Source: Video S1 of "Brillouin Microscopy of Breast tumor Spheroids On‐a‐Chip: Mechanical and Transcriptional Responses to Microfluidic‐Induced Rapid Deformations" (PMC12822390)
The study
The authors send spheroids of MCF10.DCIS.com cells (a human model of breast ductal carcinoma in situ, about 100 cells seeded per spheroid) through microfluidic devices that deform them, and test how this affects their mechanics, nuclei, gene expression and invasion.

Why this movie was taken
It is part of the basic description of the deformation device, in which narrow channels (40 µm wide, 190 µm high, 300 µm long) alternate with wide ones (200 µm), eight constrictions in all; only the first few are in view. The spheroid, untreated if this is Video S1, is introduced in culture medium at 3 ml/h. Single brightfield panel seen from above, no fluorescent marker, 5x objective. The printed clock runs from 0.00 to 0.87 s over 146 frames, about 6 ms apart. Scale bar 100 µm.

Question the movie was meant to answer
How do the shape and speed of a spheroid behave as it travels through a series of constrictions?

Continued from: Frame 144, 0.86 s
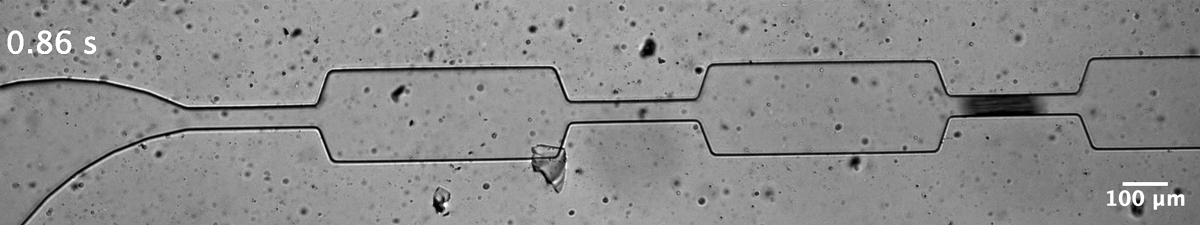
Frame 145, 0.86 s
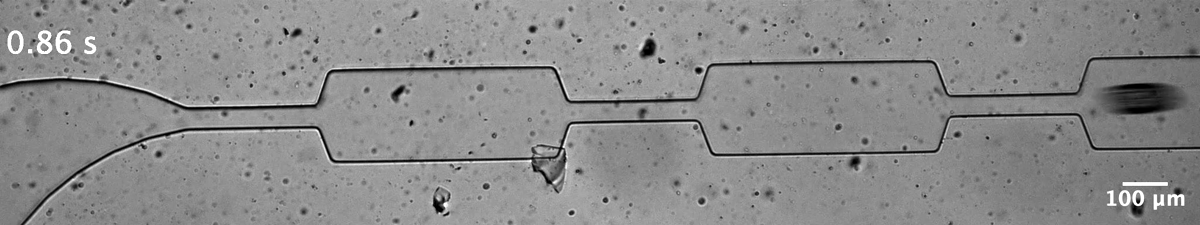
The spheroid has left the third constriction and sprung outward again, its freed cells widening the body from about 40 to 70 µm within one 6 ms step. It reached that same width just after the first and second releases. Three matching recoils suggest that cells, nuclei and junctions store and return a similar elastic strain each time, with no visible sign of cumulative weakening. The shortfall from the original 105-110 µm persists, but only milliseconds of freedom separate the squeezes, so this cannot distinguish slow viscous recovery from permanent reshaping.

The aggregate advances about 300 µm, roughly 50 mm/s, as medium carries it without wall contact. Its apparent length near 200 µm probably includes some 50 µm of blur, leaving about 150 µm of tissue. It is again slightly tilted and 10-15 µm off the midline, so release or shear may be uneven. The tissue stays cohesive, with no cells visibly detached.

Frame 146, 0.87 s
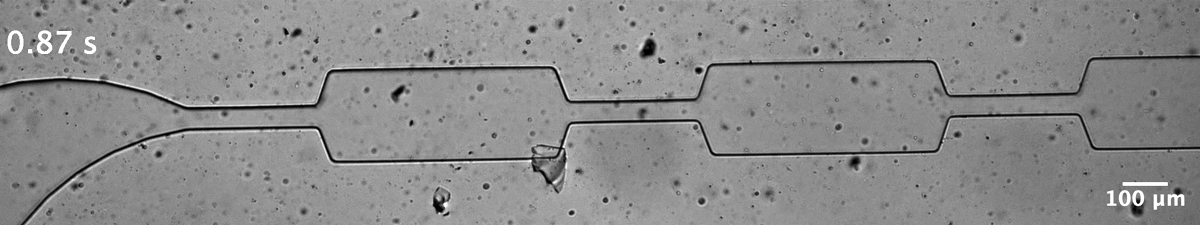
The spheroid has been carried out of view into the third chamber, so its later recovery and the five remaining constrictions cannot be followed here. To clear the field, its rear had to travel at least about 230 µm in 6 ms, or at least 40 mm/s, consistent with free transport in the medium.

No cells or fragments are visibly left behind; the specks uncovered by its departure appear fixed. Junctions therefore seem to have held the tissue together through three squeezes, although single lost cells could have been swept away unseen.

Overall, the first entry took roughly 0.8 s, whereas the next two constrictions were crossed within about 40 ms. The spheroid probably behaves as a cohesive viscoelastic tissue: each release brings a fast elastic recoil to about 70 µm wide, while slower, incomplete recovery leaves it preshaped for the next throat. Softening or a higher driving pressure may also contribute, but shape alone cannot separate these from retained elongation, or reveal nuclear damage or gene responses.

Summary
The spheroid behaves as a small, cohesive, viscoelastic tumour tissue: its cells, nuclei and junctions store elastic strain quickly, while slower losses delay entry and full recovery. Medium carries it in nearly round, about 110 µm wide (0.00 s), and within about 0.01 s it brakes against the funnel walls. It reseats itself in the throat, probably by rolling (0.05-0.07 s), and then creeps, slowing to about 30 µm/s by 0.24-0.41 s without fully stopping. A cell-sized speck slips past the jammed tissue at about 0.12 s, so medium bypasses it and limits the push. From about 0.42 s yielding speeds up, and by 0.80 s the whole tissue slides through as a plug 40 µm wide and about 160 µm long. The final runaway probably arises because less and less bulging tissue remains to be squeezed, perhaps helped by rising upstream pressure or softening. On release (0.82 s) the cells spring outward within milliseconds, but only to about 70 µm wide. Preshaped in this way, the spheroid crosses the second and third constrictions without visible stalling (0.83-0.86 s), recoiling to a similar width each time. It leaves view by 0.87 s with no visible cell loss.

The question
The movie answers this partly. Shape is clear: the spheroid forms a wedge at the first throat (0.35 s), a channel-wide plug inside (0.80 s), and an incompletely rounded body about 70 µm wide after each release (0.82, 0.85 and 0.86 s). The speed pattern is also clear: arrival at about 40-45 mm/s, creep at or below 0.1 mm/s for most of the jam, sudden breakthrough near 0.79 s, then about 10 mm/s on leaving. Later constrictions are crossed at roughly 25 mm/s and chambers at roughly 50 mm/s. These later values are rough, because each step is a single 6 ms frame and blur distorts length (0.84 s). One spheroid, three of eight constrictions and no height view limit generalisation. Two companion device movies, which I could not match with certainty to the drug treatments, show how much passage varies: one spheroid enters in under 0.1 s, while another jams for over 1.4 s at the first throat.

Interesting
First, the tissue's creep slows to about 30 µm/s, then speeds up after about 0.42 s. This could mean delayed softening, loss of wall grip or rising pressure behind the plug. I am confident of the change, not of its cause. Medium clearly bypassed the tissue early in the stall, and specks still moved at 0.40 s, so a simple complete seal is not needed. Recording upstream pressure while varying wall coating and perturbing actomyosin or cadherins would help separate these.

Second, only the first entry is slow in this movie. Retained elongation probably explains much of this, with softening or a brief surge of stored pressure also possible. It is not a general rule: in one companion movie a spheroid passes the second constriction quickly but flattens against the third throat and jams again for about 0.8 s. Varying the rest time and orientation between constrictions, and comparing pre-elongated with round spheroids at known pressure, would test it.

Third, recoil stops near 70 µm wide after all three squeezes, suggesting fast elastic recovery alongside a slower component. A spheroid caught in a trap in another companion movie, apparently after deformation, supports this: it is about 1.3 times longer than wide after 4 s and about 1.15 times after 30-50 s, though the trap also presses on it. I am fairly sure of the widths, less so of the mechanism, since height is hidden. Side-view imaging with labelled nuclei and membranes could show whether cells stay stretched or have rearranged.

